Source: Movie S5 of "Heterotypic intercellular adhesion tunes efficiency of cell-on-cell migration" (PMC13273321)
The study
The authors combine live imaging, genetic changes in E-cadherin level and a computer model to ask what adhesion between migrating primordial germ cells and the gut epithelial cells does as germ cells cross the gut wall.

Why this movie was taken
It follows individual germ cells at higher time resolution than the other movies, in a live, otherwise unmanipulated embryo with both proteins tagged at their own genes. Vasa-GFP (green) marks germ cells; E-cadherin-mScarlet (magenta) reports the adhesion protein. Dorsal cross-sectional view at the basal surface of the gut during the germ cell exit stage; single plane, two-photon microscope, one frame per minute, 9 frames. The printed clock runs 00:00 to 00:08 (hours:minutes). Left: two-colour merge. Right: same field in inverted grey (dark = signal), unlabelled but apparently E-cadherin alone. The large round bright magenta objects are not identified by the authors. No scale bar.

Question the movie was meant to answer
Where is E-cadherin in and around germ cells and neighbouring gut cells at this stage, and does its distribution change with time?

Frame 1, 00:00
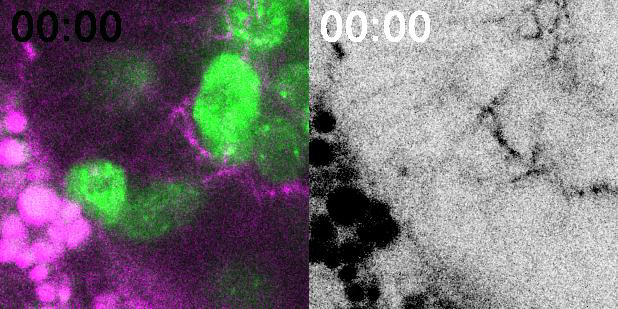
Primordial germ cells are crossing the embryonic midgut wall here. From other work, they are carried into the posterior midgut pocket during gastrulation, then separate from one another under direction of the receptor Tre1 (PMC7479147) and pass between gut cells as that epithelium loosens its contacts (PMC7716568). E-cadherin binds E-cadherin on the neighbouring cell, so it could hold a germ cell back or give it grip; this movie asks where it sits at the basal surface and whether it shifts within minutes.

At the start, Vasa fills the germ cell cytoplasm, with brighter puncta that are probably germ granules. An elongated germ cell lies with several others in a loose group, while two sit apart; dimmer ones are probably partly outside this plane. E-cadherin runs in broken, patchy strands along one flank and below the elongated cell, and continues away from it. In the same study's wider view, such a line marks the lumen-facing side of the gut wall, with an E-cadherin-poor band of wall and then yolk outside it. The group therefore probably lies at the lumen side, and the separated pair, next to large round bodies that are probably yolk, in or beyond the outer wall. No germ cell has a continuous E-cadherin rim; the brighter of the pair shows one punctum near its free edge. At a shared contact, this single plane cannot tell which cell supplies the protein, and glare from the presumed yolk could hide weak junctions.

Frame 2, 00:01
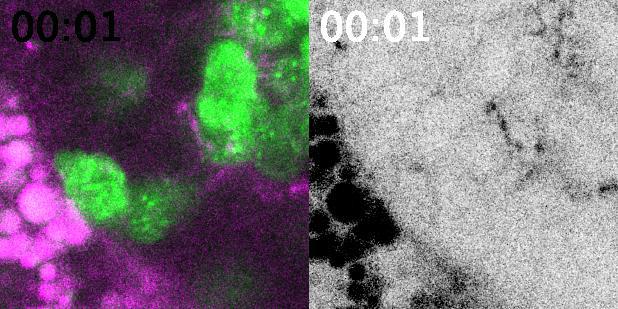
The germ cells are deforming within a single minute, as actively motile cells do, while the nearby E-cadherin changes more modestly. The elongated germ cell has narrowed over much of its length and gained a shallow waist on the flank facing the E-cadherin strand. Its Vasa-filled cytoplasm is now less even toward the end nearest the lower strand. Cortical actomyosin contraction or squeezing by neighbours could both do this, and so could a slightly different slice through a tilted cell.

The flank strand persists as a thinner, beaded line ending in a bright punctum, but its forked end is gone and the strand below the cell has faded. Because several strands dim together while Vasa brightens in neighbouring germ cells, a small focus shift is as likely as junction disassembly. One E-cadherin spot overlaps the elongated cell's lower end at both times, perhaps a contact above or below it.

In the separated pair, the brighter cell's profile has broadened by about a third, toward the presumed yolk. It still carries a faint E-cadherin punctum near its free edge but no continuous rim.

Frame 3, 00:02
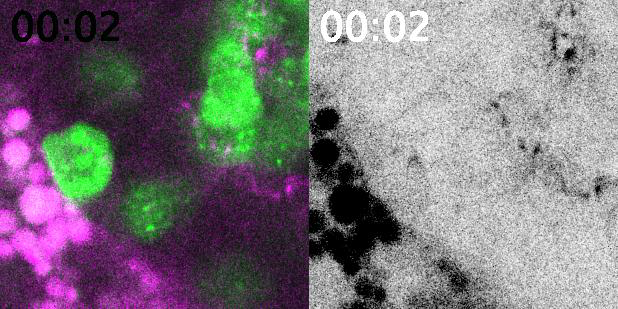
The brighter germ cell of the separated pair has pulled away from its dimmer partner and shifted by about 0.4 of its diameter in one minute, along the edge of the presumed yolk, while the yolk and partner barely move. Active migration therefore fits better than tissue drift, although a tilted cell passing through the plane could exaggerate the shift. Its flat side still lies against the presumed yolk, its opposite side has rounded, and a Vasa-poor interior, probably nucleus, is now in section. No E-cadherin strand spans the new gap, so any adhesion there was weak or outside this plane. A faint E-cadherin patch sits on the edge facing away from the yolk, where a punctum was present before the move, so the cell is not simply devoid of detectable signal.

Around the elongated germ cell, the flank strand has broken into faint beads, but the lower strand is clearer and puncta beside its upper end have brightened. These opposite changes argue against uniform dimming; junction remodelling or a tilting plane remain possible.

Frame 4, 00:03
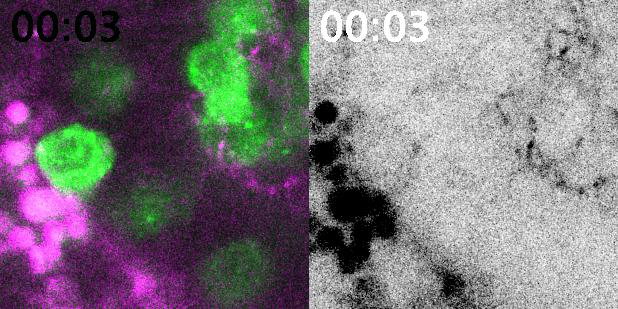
The germ cell group reshapes sharply this minute, bulging on a side with little detectable E-cadherin. A rounded lobe now protrudes from the elongated cell's flank, above the faint flank beads. Its Vasa-rich rim and dimmer core could be cytoplasm around a nucleus, so I suspect a second germ cell sliding out or into the plane; a bleb-like protrusion is also possible. The "elongated germ cell" of my earlier notes may therefore be two overlapping cells.

At the group's lower end, E-cadherin puncta now form a more complete beaded arc around the dimmer Vasa region. This is probably a gut-facing boundary, but neither its owner nor new junction assembly can be established: a distant germ cell brightens while the lone cell's former partner dims, so cells are moving through the plane.

The lone cell loses its flat side and rounds up, with little net travel. Its faint E-cadherin patch persists on the edge away from the presumed yolk.

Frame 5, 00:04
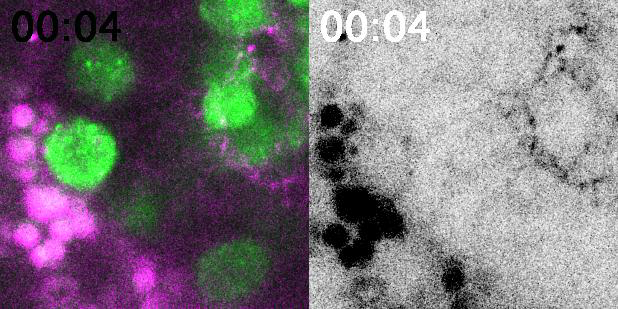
The elongated profile resolves into a compact, round germ cell, while the lobe above it fades to a dim Vasa haze. This supports the suspected second cell, now mostly out of the plane. A retracting bleb fits less well, since the lobe seemed to contain a nucleus.

E-cadherin now traces a longer beaded arc, joining puncta near the group's upper end to the flank and lower boundary and partly enclosing the dimmer Vasa region. The flank portion overlaps the round germ cell, with spots at its lower edge. The cell may be straddling a gut-facing boundary or lying above or below it. Its lone neighbour has no comparable rim.

That lone cell stays round and shifts slightly along with the presumed yolk, so its fast migration has paused. Its nuclear region is less distinct, while a distant germ cell brightens and shows granule-like Vasa puncta. Movement through the plane could therefore make the E-cadherin arc look more complete without new junction assembly.

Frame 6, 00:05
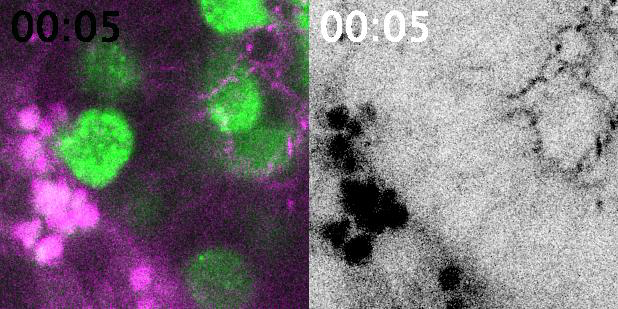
The lone germ cell is moving again and has become polarised. It shifts away from the presumed yolk by more than the yolk itself drifts, and its round outline now tapers to a Vasa-poor point on the yolk-facing side. A trailing tail still held to its surroundings would look like this; so would a new protrusion extending back toward the yolk. Any E-cadherin at the tip is inseparable from yolk glare, so adhesive tethering is only a guess.

In the group, E-cadherin now outlines a branching network: a straight strand meets the round germ cell's upper edge, and bright puncta appear on the far side of the dimmer germ cell. Part of the network encloses a small, Vasa-negative profile, strengthening the idea that these are gut cell borders. The flank strand still crosses the round germ cell, with no E-cadherin following its whole outline. Such extensive borders appearing in a minute, while the dimmer germ cell also sharpens, favour junctions entering the plane over wholesale assembly.

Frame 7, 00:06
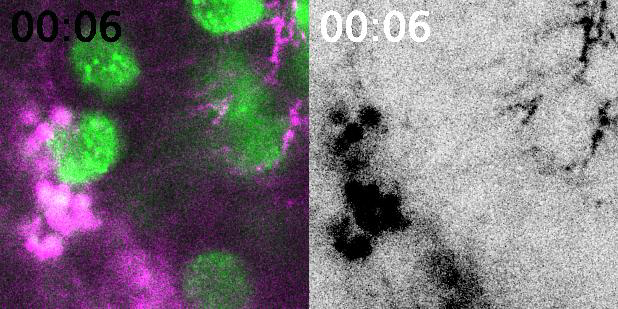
The lone germ cell has reversed, moving back toward the presumed yolk by roughly a sixth of its diameter while the largest yolk cluster stays nearly still. Its pointed, yolk-facing end has become a broad, Vasa-poor front tucked among the yolk bodies, and most Vasa lies toward the opposite side. This weakens my suggestion of a trailing tail: the point was more probably a protrusion the body then followed, though recoil on an attachment, or an oblique slice, could look similar. Smaller yolk bodies beside it have rearranged, so local pushing may contribute. No clear E-cadherin rim appears on its free edge; yolk glare hides the other side.

The former partner has now faded into background. A different germ cell, dim until now and on the lone cell's opposite side, sharpens with bright granule-like Vasa puncta as it enters the plane. Meanwhile the round germ cell in the group blurs to haze, and the flank strand crossing it shrinks to a short fork. On the group's far side, E-cadherin instead forms thicker, brighter segments. Local clustering is possible, but simultaneous changes in Vasa focus favour a different depth of the gut borders being sampled.

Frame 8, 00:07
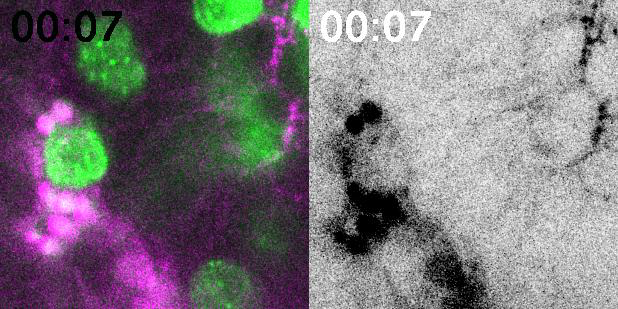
The lone germ cell continues its move toward the yolk and rounds up, advancing about a sixth of its diameter into a pocket between two yolk clusters. The upper yolk bodies shift slightly the other way and the lower cluster stays still, so whole-field drift does not explain the move. Vasa now forms a fuller ring around a dimmer, roughly central nucleus. The body filling the space its point occupied supports a leading protrusion, although the broad Vasa-poor "front" I described last minute may have been partly an off-centre nucleus. E-cadherin still makes no continuous rim on its free side; the hazy signal on the yolk side cannot be told from out-of-focus yolk.

The germ cell that came into focus on the lone cell's other side elongates, with scattered granule-like Vasa puncta. In the group, the flank fork has almost vanished, while the beaded far-side strands persist beside blurred germ cells. E-cadherin is thus being lost from view on the group's yolk-facing flank and kept on its far side. The fork's loss could be disassembly or, more likely, a change in sampled depth; it does not by itself show that the far-side junctions are more stable.

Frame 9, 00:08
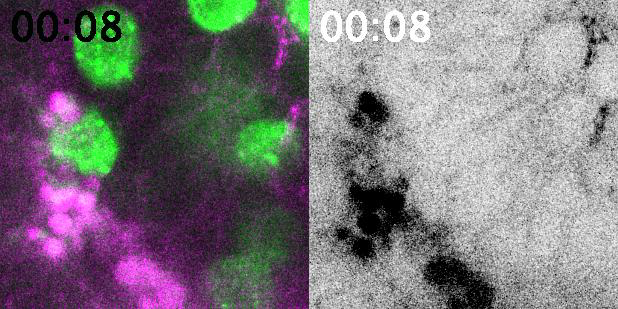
The lone germ cell reverses again, backing out of the yolk pocket by roughly a fifth of its diameter while the lower yolk cluster moves much less, so its settling was only a pause. The upper yolk bodies shift partly the same way, so some of this may be shared local movement. Most Vasa-rich cytoplasm now lies on the free side, and a dim lobe remains toward the yolk. That lobe could be a trailing rear or a protrusion left behind, or part of the cell tilting out of the plane. No E-cadherin rim follows the free edge, so this back-and-forth probing goes on without obvious adhesion there.

The germ cell on its other side becomes compact and bright, while the lowest germ cell blurs; both probably changed depth. In the group, a compact germ cell sharpens beside the lower far-side E-cadherin strand, touching it at one edge only. That strand shortens and the arc beneath the group disappears, but both far-side strands persist. The boundary itself has not stayed put: between 00:00 and 00:05 its flank shifted inward by about half a germ cell diameter, and its clearest part then passed to the far side. E-cadherin stayed patchy at germ cell contacts throughout. Single-plane sampling cannot show whether it was redistributed.

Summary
Primordial germ cells migrate past gut cells that must loosen their contacts to let them through. E-cadherin could hold a germ cell back or give it grip. At 00:00 a patchy E-cadherin strand flanked an elongated germ cell in a loose group, while a germ cell near the presumed yolk had one punctum and no rim. In the same study's wider view, such a strand marks the lumen-facing side of the gut wall and yolk lies outside it. The group is therefore probably lumenal and the lone cell in or beyond the outer wall; no complete crossing is followed. By 00:02 the lone cell had moved away from its dim partner by about 0.4 of its diameter; it then paused, tapered and made small reversals (00:04–00:08). Nearby yolk shifted as well, so those reversals are less secure than the first move. The partner faded out of the plane by about 00:06, while another germ cell beyond the lone cell came into focus. In the group, one profile resolved into at least two cells by 00:04, when a beaded E-cadherin arc partly enclosed a dimmer germ cell. Far-side puncta at 00:05 became thick strands at 00:06 and persisted to 00:08 as the arc faded.

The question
The movie answers this partly. E-cadherin lies mainly in beaded, discontinuous strands along probable gut cell borders, some touching germ cells (00:00, 00:04, 00:06). Germ cells show at most faint or local signal, such as the lone cell's edge patch at 00:02, and no continuous rim. That is not evidence that they lack it: in earlier work germ cells kept E-cadherin on their surface while separating, enriched at the tail (PMC7479147). At shared contacts the supplying cell is unknown. The pattern changes from minute to minute. The flank strand fragments by 00:02. The arc at 00:04 probably continues the boundary already partly visible at 00:00, whose flank shifts inward by about half a germ cell diameter by 00:05. Far-side strands dominate at 00:06–00:08. Because Vasa focus changes too, these frames cannot separate redistribution from sampling a different depth.

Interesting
First, the lone germ cell moves about 0.4 of its diameter between 00:01 and 00:02 with no visible E-cadherin bridge to its partner, then slows. It may migrate in bursts with weak adhesion. I am fairly sure of the move, less sure of its cause. Fast volumetric imaging with a myosin reporter, plus germ cell-specific E-cadherin knockdown, would test this.

Second, E-cadherin segments partly surround a germ cell at 00:04 and 00:06. This could be a gap between gut cells that remodels during passage, the edge of the lumen closing in the sampled plane, or simply cells overlapping in depth. Confidence is low. A gut membrane marker and E-cadherin tagged separately in each tissue would decide.

Third, the large bright bodies rearrange beside the lone germ cell. They could be yolk, or degradative compartments retaining mScarlet. Similar bodies fill the region outside the gut wall in the wider view, so I favour yolk fairly strongly. They also show weak signal in the Vasa channel, but their saturation makes that undiagnostic. Imaging embryos without mScarlet and adding a lysosomal marker would distinguish these.

